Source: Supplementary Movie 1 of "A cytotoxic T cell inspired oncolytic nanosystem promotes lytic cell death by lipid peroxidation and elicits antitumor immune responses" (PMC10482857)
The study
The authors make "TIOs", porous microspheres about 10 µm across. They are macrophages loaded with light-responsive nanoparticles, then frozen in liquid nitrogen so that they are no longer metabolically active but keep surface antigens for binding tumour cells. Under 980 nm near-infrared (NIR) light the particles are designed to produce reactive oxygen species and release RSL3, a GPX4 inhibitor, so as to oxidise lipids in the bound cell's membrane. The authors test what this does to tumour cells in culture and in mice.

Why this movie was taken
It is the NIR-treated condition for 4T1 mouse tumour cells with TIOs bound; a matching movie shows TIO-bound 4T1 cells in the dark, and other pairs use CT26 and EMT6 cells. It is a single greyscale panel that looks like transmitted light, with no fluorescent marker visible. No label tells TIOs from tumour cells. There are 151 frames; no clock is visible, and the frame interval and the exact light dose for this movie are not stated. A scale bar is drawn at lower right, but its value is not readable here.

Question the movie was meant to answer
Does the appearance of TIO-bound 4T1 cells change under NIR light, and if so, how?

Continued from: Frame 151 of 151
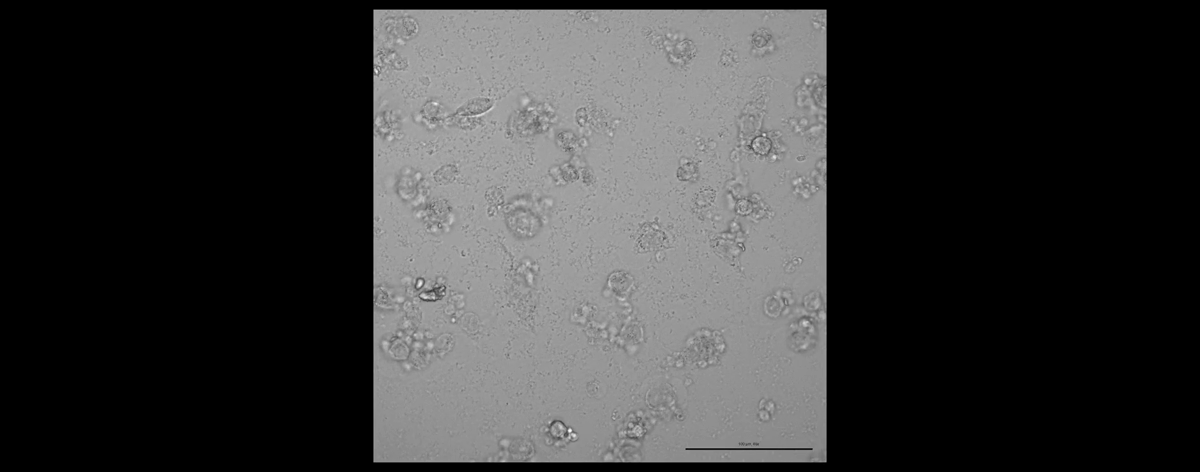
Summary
4T1 cells stay spread while adhesions resist actomyosin tension, and stay sealed while lipid repair keeps pace with oxidation. NIR-activated TIOs are designed to tip that balance with reactive oxygen species and RSL3. Some cells already looked granular or rounded at frame 1, but so did cells in the dark movie. By frames 4 to 10 several cells shed adhesions and retracted, the large spread cell collapsing into a ball; the spiky cell followed by frame 20. The first probable lysis came at frame 20 at the right edge, and a clear ballooning sequence followed at 34 to 38: cells turned pale and grainy, some inside wide, thin envelopes, as expected when leaky membranes admit water and lose protein. Two detached balls and the right-hand spindle failed together at about 45 to 47, and then failure spread cell by cell. Many cells rounded and blebbed first, while the right-hand spindle (46), broad spread cell (by 78) and central spindle (123 to 125) failed without rounding. By frame 151 most cells were remnants, but the upper spindle and three compact refractile cells persisted.

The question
Yes, appearance changes strongly: TIO-bound 4T1 cells retract, often round and bleb, then lose refractility, sometimes ballooning, and leave granular remnants. Frames 1 and 10 show early retraction; 36 to 38, 53 and 91 show ballooning; 110 and 125 bracket the loss of the central spindle. In the matching dark movie, of the same length in frames, TIO-bound cells keep crisp borders, many lose their granular fringe, and no comparable lysis appears. Binding TIOs is therefore not enough without light. The movies do not test NIR without TIOs, and light timing is unstated. The sequence fits ferroptosis: in RSL3-treated cells, lipid peroxidation precedes a calcium rise, then rounding, a swelling bleb and membrane breakdown [PMC8167089]. Blebbing and ballooning also occur in necroptosis and pyroptosis [PMC10987646], and transmitted light shows neither lipid peroxidation nor GPX4 inhibition.

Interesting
Retraction precedes visible lysis by many frames in several cells; the large cell waits about 40 frames as a ball. Calcium entry comes before rounding in RSL3-treated cells [PMC8167089], so it could drive this, though handling or heating could too. I am confident of the order, unsure of the cause. Calcium imaging with a membrane-impermeant dye, myosin inhibition and NIR-only controls would test it.

Cells lyse at very different times, apart from the burst at 45 to 47, and the upper spindle outlasts a ballooned neighbour. Unequal TIO binding or antioxidant capacity could explain this, and it argues against prompt, obligatory spread by contact. The spread in timing is clear; the explanation is a guess. Labelled TIOs, a lipid-peroxidation sensor and single-cell tracking would test it.

Fine granules on the bare substrate increase about threefold, mostly between frames 10 and 60, and remain. They barely change in the dark 4T1 movie. They also fail to increase in the NIR-treated EMT6 movie, where many cells balloon, so they are not a simple product of lysis. They could be shed vesicles, TIO fragments or precipitate. The increase is clear, though focus may contribute; their identity is unknown. Separate membrane and nanoparticle labels, plus a cell-free TIO control under NIR, would distinguish them.

